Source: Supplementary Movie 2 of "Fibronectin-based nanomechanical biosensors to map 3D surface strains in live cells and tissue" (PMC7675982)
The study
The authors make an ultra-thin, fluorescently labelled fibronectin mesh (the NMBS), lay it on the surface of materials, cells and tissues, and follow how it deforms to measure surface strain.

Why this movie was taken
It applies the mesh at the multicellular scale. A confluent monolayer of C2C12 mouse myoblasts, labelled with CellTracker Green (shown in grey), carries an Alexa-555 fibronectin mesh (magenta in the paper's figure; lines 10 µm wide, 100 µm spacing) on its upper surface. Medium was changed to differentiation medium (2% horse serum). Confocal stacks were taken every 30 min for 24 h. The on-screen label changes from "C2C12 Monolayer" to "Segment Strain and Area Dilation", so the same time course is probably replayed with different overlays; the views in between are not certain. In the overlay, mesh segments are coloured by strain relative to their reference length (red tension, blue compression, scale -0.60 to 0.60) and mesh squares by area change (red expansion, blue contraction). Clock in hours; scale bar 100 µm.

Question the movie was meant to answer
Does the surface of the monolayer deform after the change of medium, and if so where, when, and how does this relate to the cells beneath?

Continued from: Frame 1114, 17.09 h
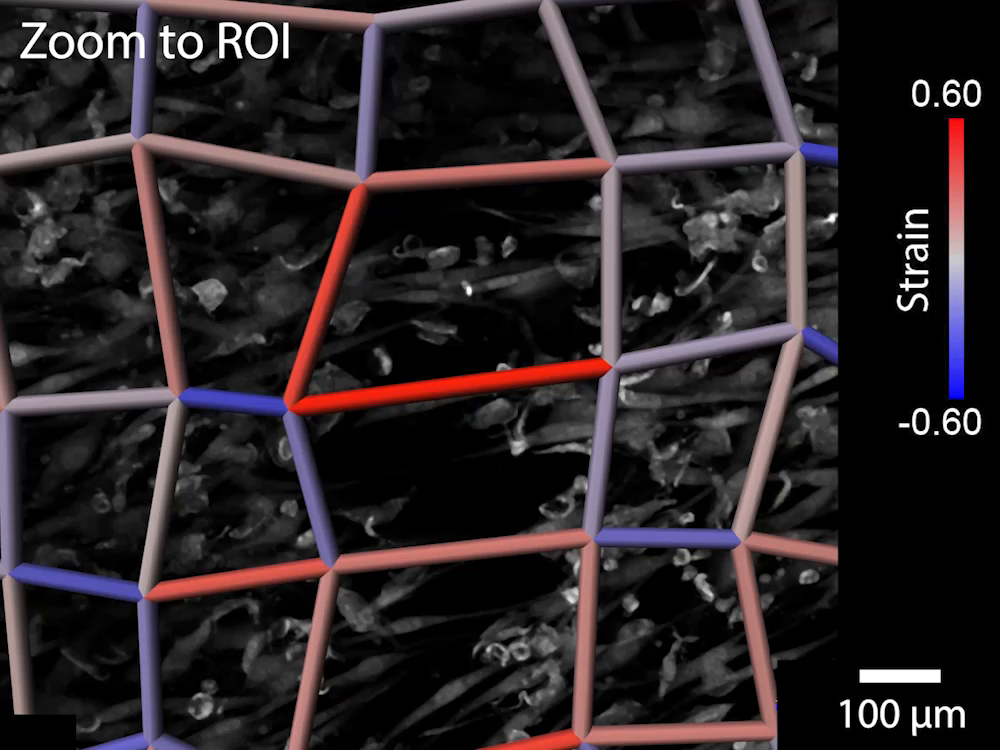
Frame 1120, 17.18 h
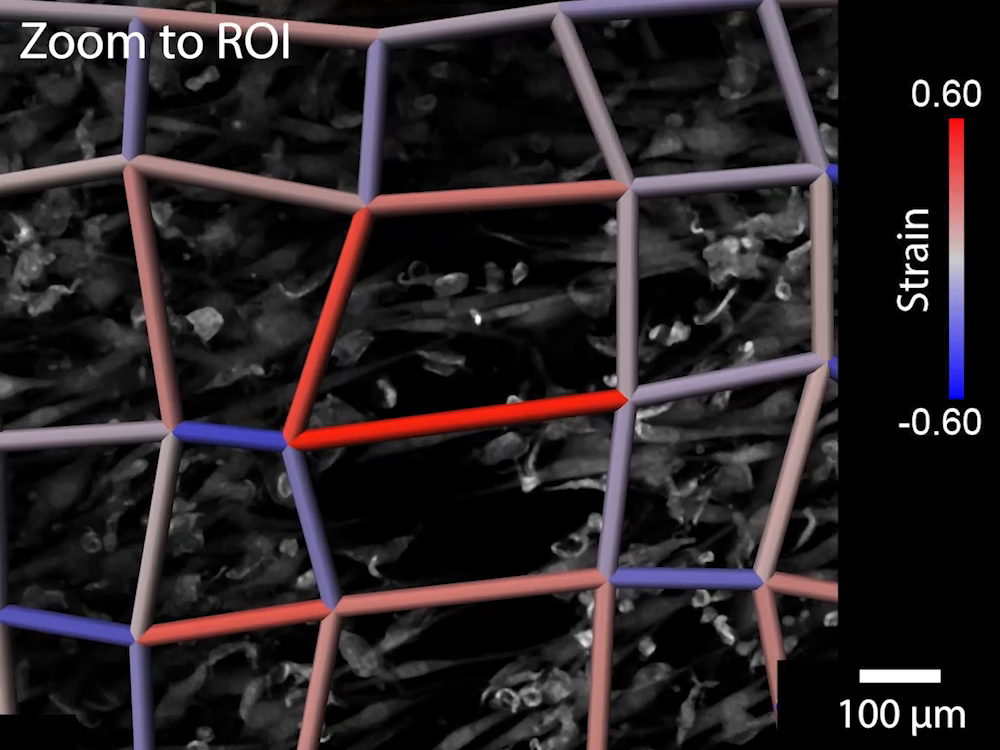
The myoblast sheet itself is unchanged: the same late strain map is enlarged a little further, with no segment changing strain.

The enlarged map lets me refine how the steep, stretched segment beside the upper patch lengthened. If neighbouring cell files had only slid along their axis, tilting a segment that began perpendicular to them, its length would have grown by roughly a tenth. Its strain is several times that, so the files probably also separated, and I gave shear too much weight. Its lower crossing also joins the longest central segment to a strongly shortened one. Displacement of that one anchor away from the opening could thus contribute to all three strains.

The opening's upper edge is stretched far more than its lower edge, while both ends are shortened, so its surface did not extend uniformly. Faint, thin processes reach into its upper part, supporting sparse or deeper cells rather than a wholly empty gap.

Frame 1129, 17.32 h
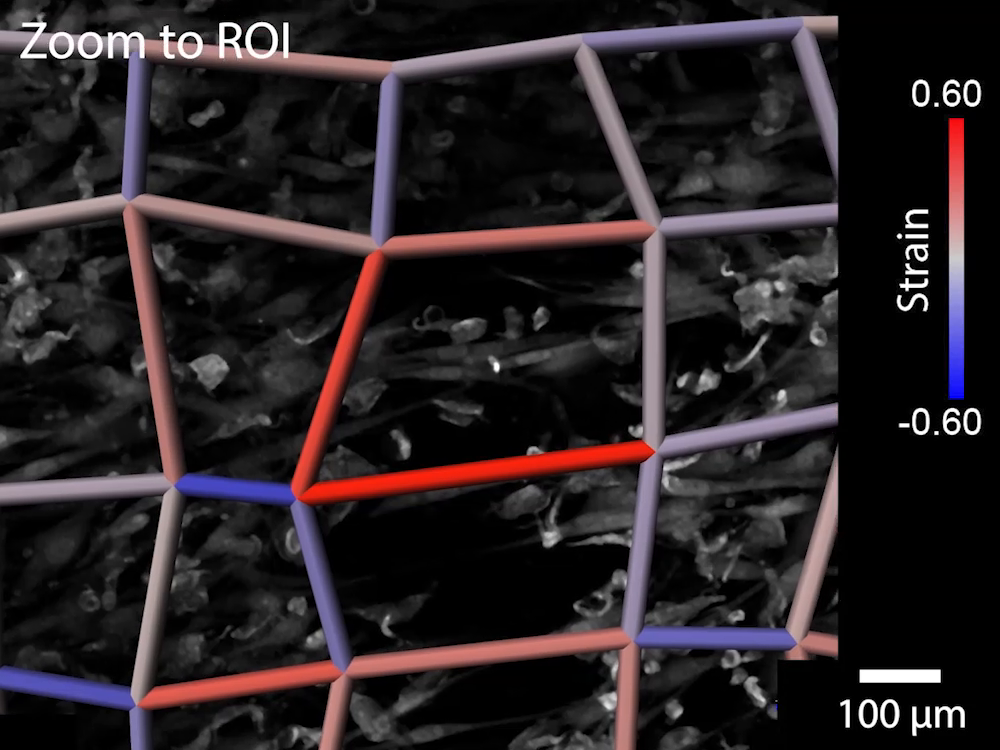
The myoblast sheet does not change over this interval: the same late state is enlarged again, and no segment changes strain or cell changes place.

The larger view does allow a check that is independent of scale. The long, stretched segment along the opening's upper edge is about 1.6 times as long as nearby near-neutral segments, and its strain reads about 50%, near the top of the scale. Its shortened neighbour, over the crowded cells next to the opening, is only about a third of its length, yet together the two span little more than two near-neutral segments. The neighbour began somewhat shorter than the edge, so its loss offsets only about half of the edge's gain; the pair as a whole has lengthened by roughly a seventh.

That fits cells carrying their shared fibronectin anchor toward the crowded group while the far end of the edge also moved outward, rather than one or the other alone. The map cannot show whether traction, migration or failing contacts moved it.

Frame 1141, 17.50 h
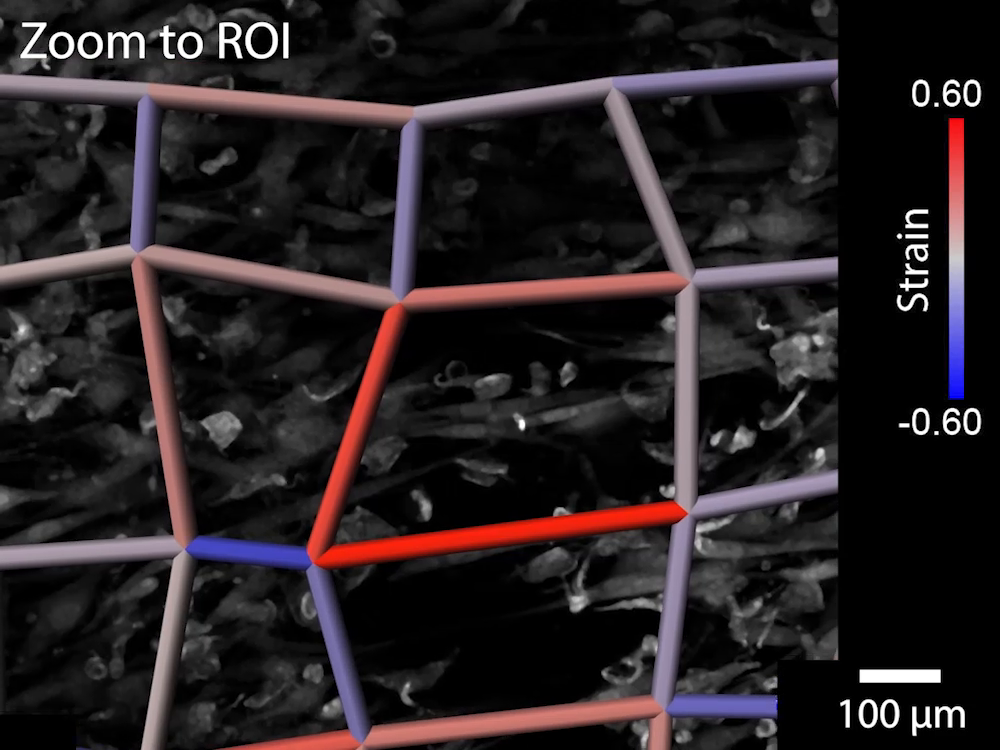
The myoblast sheet does not change here: the same late state is enlarged and shifted, with every cell and segment keeping its relative place and strain.

The enlargement adds some evidence on how the expanded patch above the central opening widened. A narrow bundle of spindles still bridges it along the cell axis, while sparse, dark bands run beside the bundle, crossed only by thin processes. Partings between files are what the steep, stretched segment would record if neighbouring files had moved apart, so this supports separation across the axis, although thin or deeper cells could fill the bands. The bundle's dye also changes in abrupt steps. That probably marks abutting or overlapping cells, since fused cells would tend to share their cytoplasmic dye, but brighter nuclei could look similar. Fusion therefore remains unproven, and the surviving bundle shows that patch expansion does not require complete loss of the cells beneath.

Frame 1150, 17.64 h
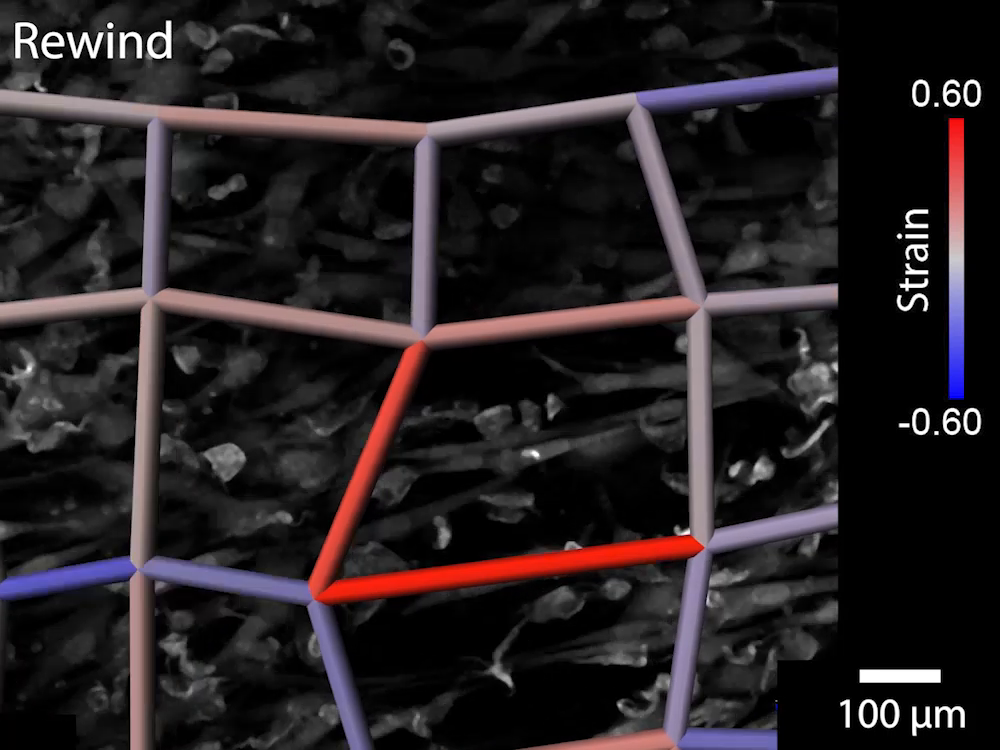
The culture now rewinds from its late state, so read forward, the myoblasts were still remodelling their surface near the end. In the earlier view thin spindles cross the space below the long, highly stretched segment; later it is darker, yet that segment hardly changes. The surface was therefore stretched before the cells beneath finished thinning out or withdrawing, so this clearing did not cause the stretch. The row above also becomes more compressed across the cell axis, suggesting cells there continue to draw together.

I need to correct my shared-anchor account: the strongly shortened neighbour is only mildly shortened in the earlier view, and it shortens later because its far crossing moves toward the anchor, passing compression over from the next segment. Yet nearby cells barely move with that crossing. Fibronectin probably slipped or released locally, or the crossing was tracked differently, so late strain there need not reflect contraction of the cells directly below.

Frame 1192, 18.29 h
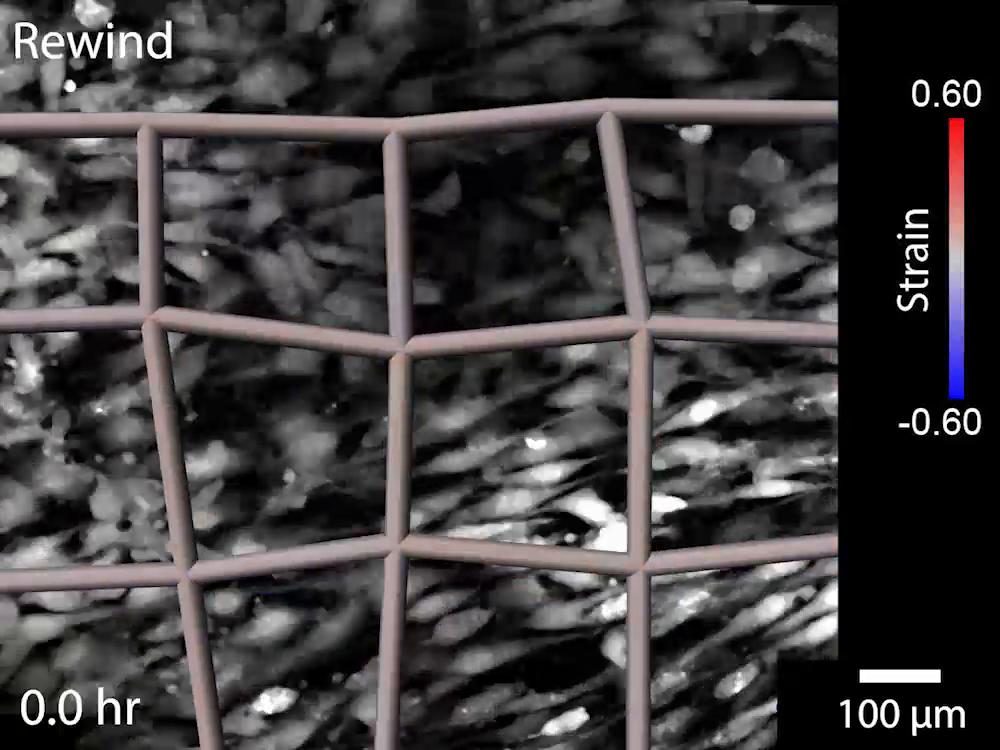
Read forward from the 0 h culture this rewind returns to, the myoblasts deform their surface within the first few hours and then remodel it. At the earliest states after 0 h the crossing left of the upper expanded patch shifts, strongly stretching the steep segment and crushing its neighbour to about half its length. That supports an early shared-anchor displacement, which my last note undervalued. The neighbour then partly recovers, while the patch's lower edge briefly shortens before lengthening again, by stages, to its late maximum as both its ends move apart. This favours changing pulls and attachments over one continuous contraction.

A dark space also opens early inside this patch, near the bright, crowded cells seen at 0 h, but spindles later span it while stretch along its lower edge grows. Cells there probably migrated or elongated to cover the space again, so local cover and surface strain can part ways. The 0 h cells look plump and bright; their later dimming may reflect thinning, cell loss or dye loss.

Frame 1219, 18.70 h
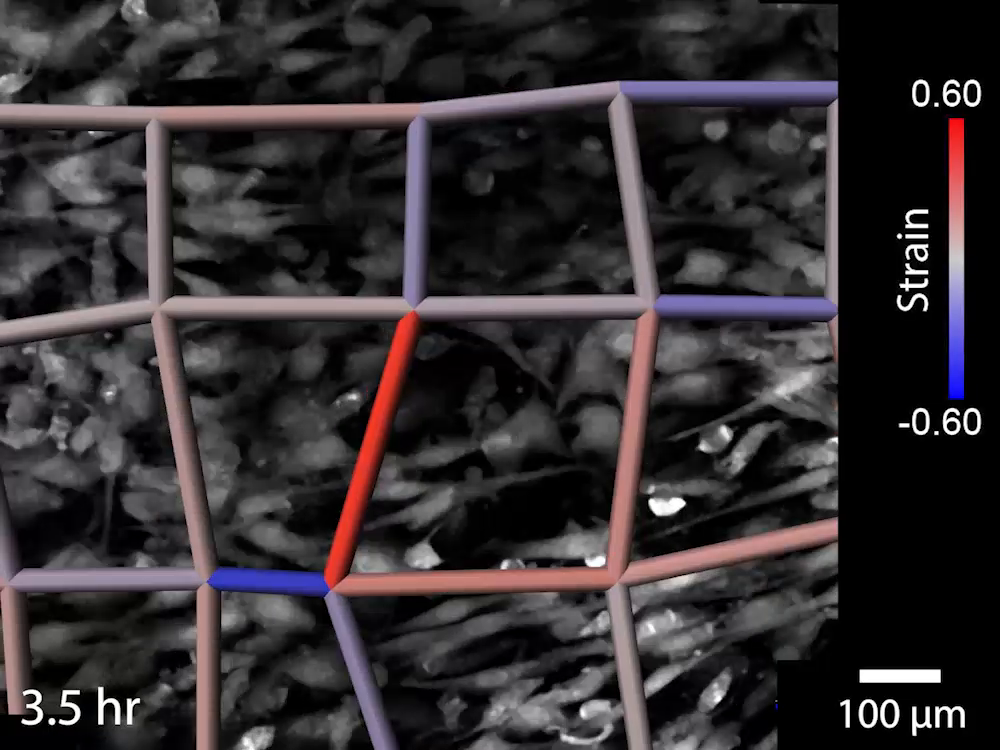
The myoblasts pull this surface apart progressively over about 3 h. The segment left of the central patch starts shortening by 0.5–1 h as its two crossings converge, and the steep segment lengthens with it, most sharply between 1.5 and 2.5 h. The steep segment's ends separate mainly across the cell axis, and its tilt adds less, which supports neighbouring files parting more than sliding.

Beneath, a dark space is already opening among the patch's spindles at 1 h, while strain is still mild, and by 2.5 h the patch's dark share has about doubled. Loss of cell contacts and surface stretch therefore probably develop together. By 3.5 h broad cells with thin processes extend across part of the patch, as if survivors were spreading into it.

From 3 to 3.5 h the displaced anchor holds its place, but crossings on both sides shift in the direction it moved, easing both the crushed segment and the stretched lower edge. Forces are probably being redistributed along the row; the cells are not simply relaxing.

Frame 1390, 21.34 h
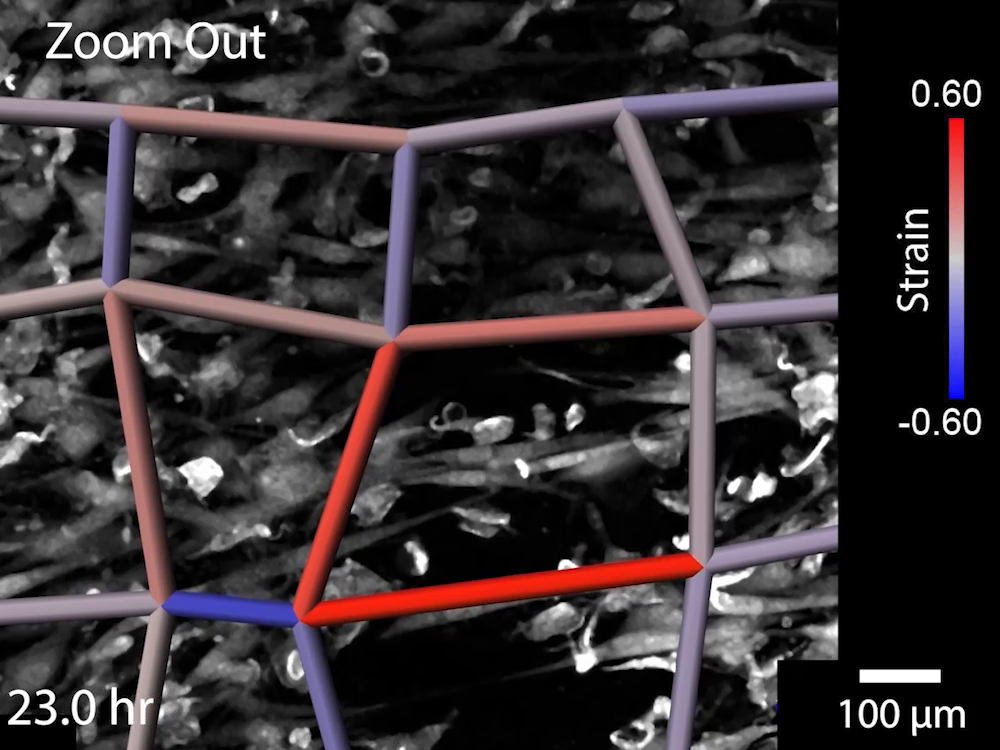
The patch's lower edge slackens before the myoblasts stretch it again in two bouts. It shortens to about a quarter below its starting length at 5.5 h, as its far crossing moves inward and the segment beyond is drawn out. It is back near neutral at 7.5 h, extended by more than a quarter at 9 h, almost on hold to 15.5 h, then climbs to about 50% by 21 h and stays there; the slight enlargement at 23 h is only the view.

In the first bout both ends separate. The far crossing also shifts outward and across the cell axis, so the segment beyond it changes from stretched to shortened and the patch's far side loses its stretch. In the second, the crushed neighbour, which had partly recovered, shortens again near the end. Cells probably gather at both ends, in episodes, instead of holding one contraction.

Below that edge, overlapping spindles persist at 11.5 h, but dark space has grown alongside the stretch, from about a fifth of the patch beneath at 5 h to over two fifths at 11.5 h and three fifths near the end. Thinning and stretch therefore advance together there, with no clear order. Within the patch, plump cells give way to slim aligned spindles, then to a bridging bundle with curled cells. Elongation and cell loss probably both thin the cover; fusion remains unproven.

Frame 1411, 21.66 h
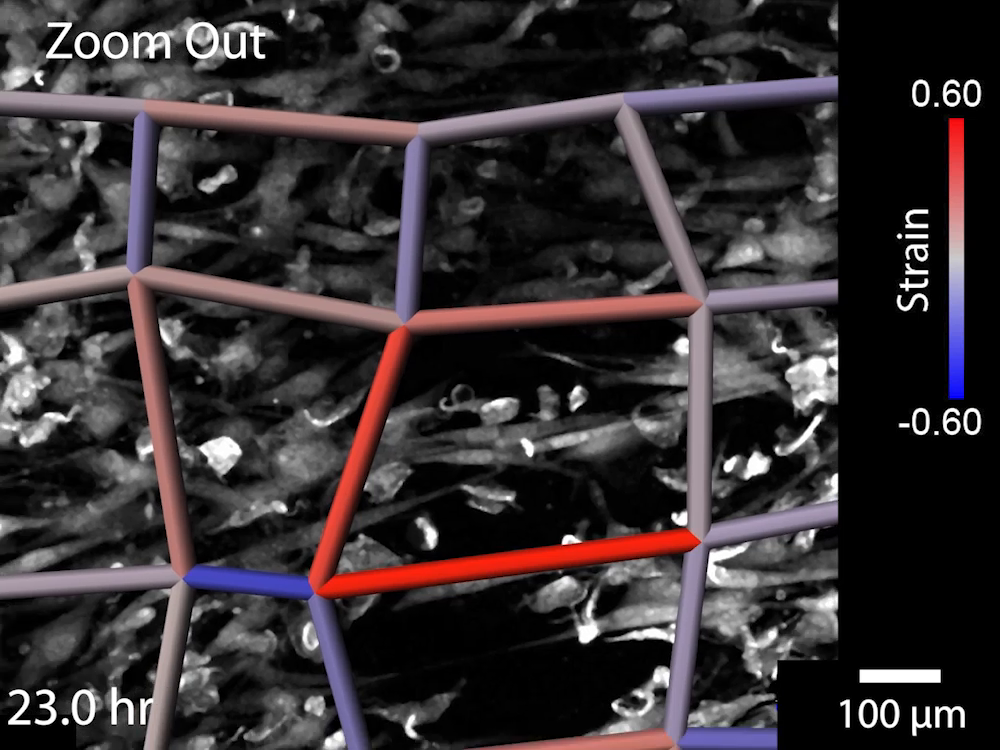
The myoblast sheet does not change here: the 23.0 h state is held while the view begins to widen, so the apparent drift and shrinking of cells and segments are not contraction. The segments entering at the bottom, a moderately stretched one below the opening and a shortened one beyond its far end, are those described earlier.

The held state does show that the patch above the opening extended unevenly across the cell axis. Its steep side is strongly stretched, whereas the opposite side is close to its starting length. The bridging spindles fit this: toward the stretched side they split into separate thin processes, and one long spindle diverges toward the displaced anchor, while at the other end the bundle stays more compact. Neighbouring files therefore probably parted mainly near that anchor and stayed better connected at the far end, although the splayed processes could equally belong to cells that later spread into the space.

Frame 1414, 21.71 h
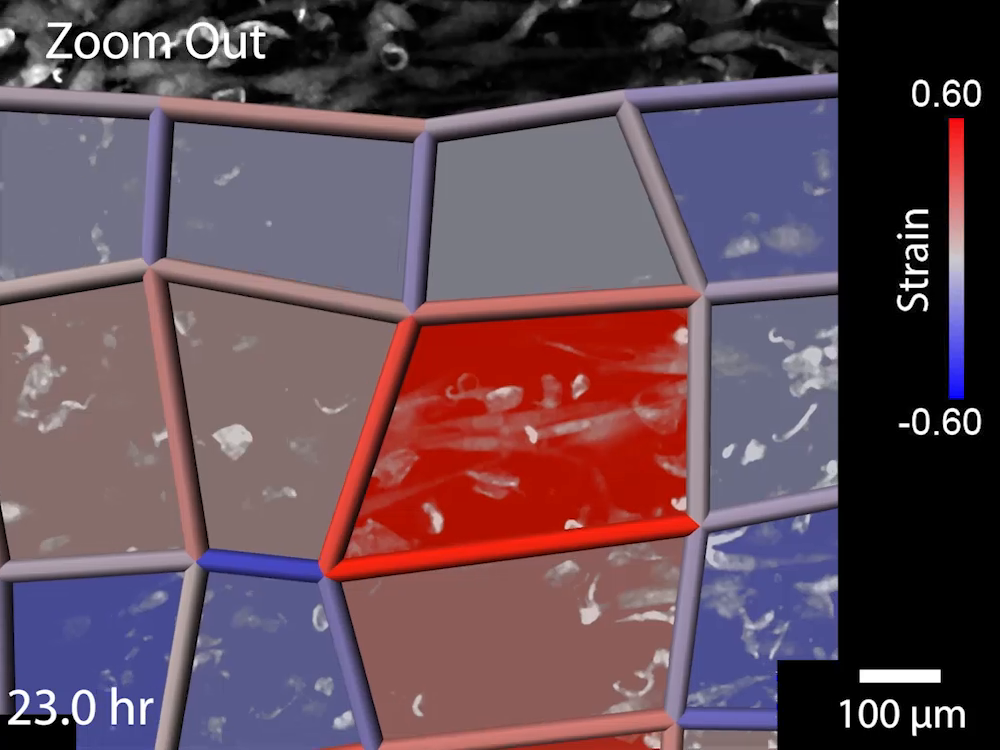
The myoblast sheet is unchanged: the 23.0 h state is still held, the area map simply returns, and spindles stay visible mainly in the expanded patch because dim cells are masked less there.

With strain and area together, the widening across the cell axis proves broader than I said, so parting was not confined to the displaced anchor. The segment one column away from the steep one is also moderately stretched, yet the patch between them gains little area because its lower edge is crushed. The fibronectin along that segment was already broken in the earlier mesh view, so its strain reports only that its two anchors moved apart. Files may have separated there while cells gathered along their axis, but no intact fibre was carrying tension between them.

The row above gives much of this back: segments in line with both stretched ones are shortened, whereas the near-neutral far side continues into a near-neutral segment. Those upper patches lose little area, partly because long edges are mildly extended. Cells therefore probably shifted fibronectin between rows as well as along them, though a static map cannot show whether pulling or crowding moved it.

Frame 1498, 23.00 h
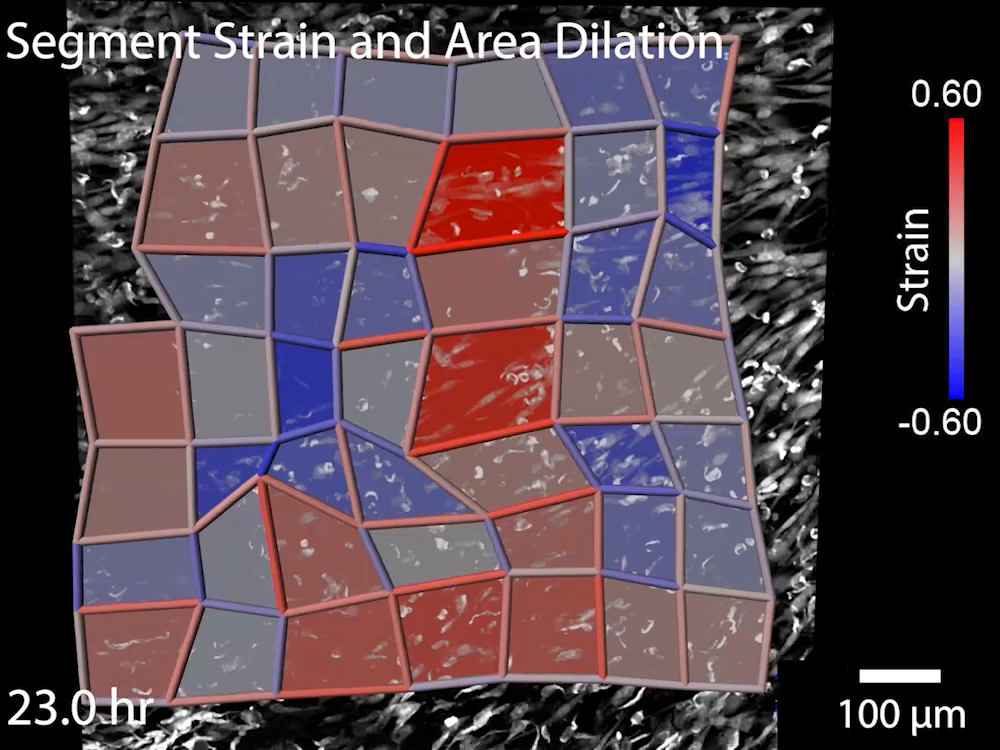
The myoblast sheet does not change here: the 23.0 h state is held while the view widens, so the shrinking cells and patches are not contraction. The whole map shows that cells deform this surface in groups. Contracted patches join into a column left of centre, and others cluster on the right flank, so cells probably move or pull together over one to a few mesh spacings, well beyond a single cell.

The two most expanded patches share a column, but the lower one is separated from the contracted column by a near-neutral patch, which was probably displaced with little change in area. Most of the bottom row is expanded, so my picture of neighbours trading area was too local; surface there may also have been exchanged across the map's edge. Gaps and curled cells extend beyond the mapped patches, which suggests that thinning and possible cell loss are culture-wide, while uneven pulling or migration sets the local pattern.

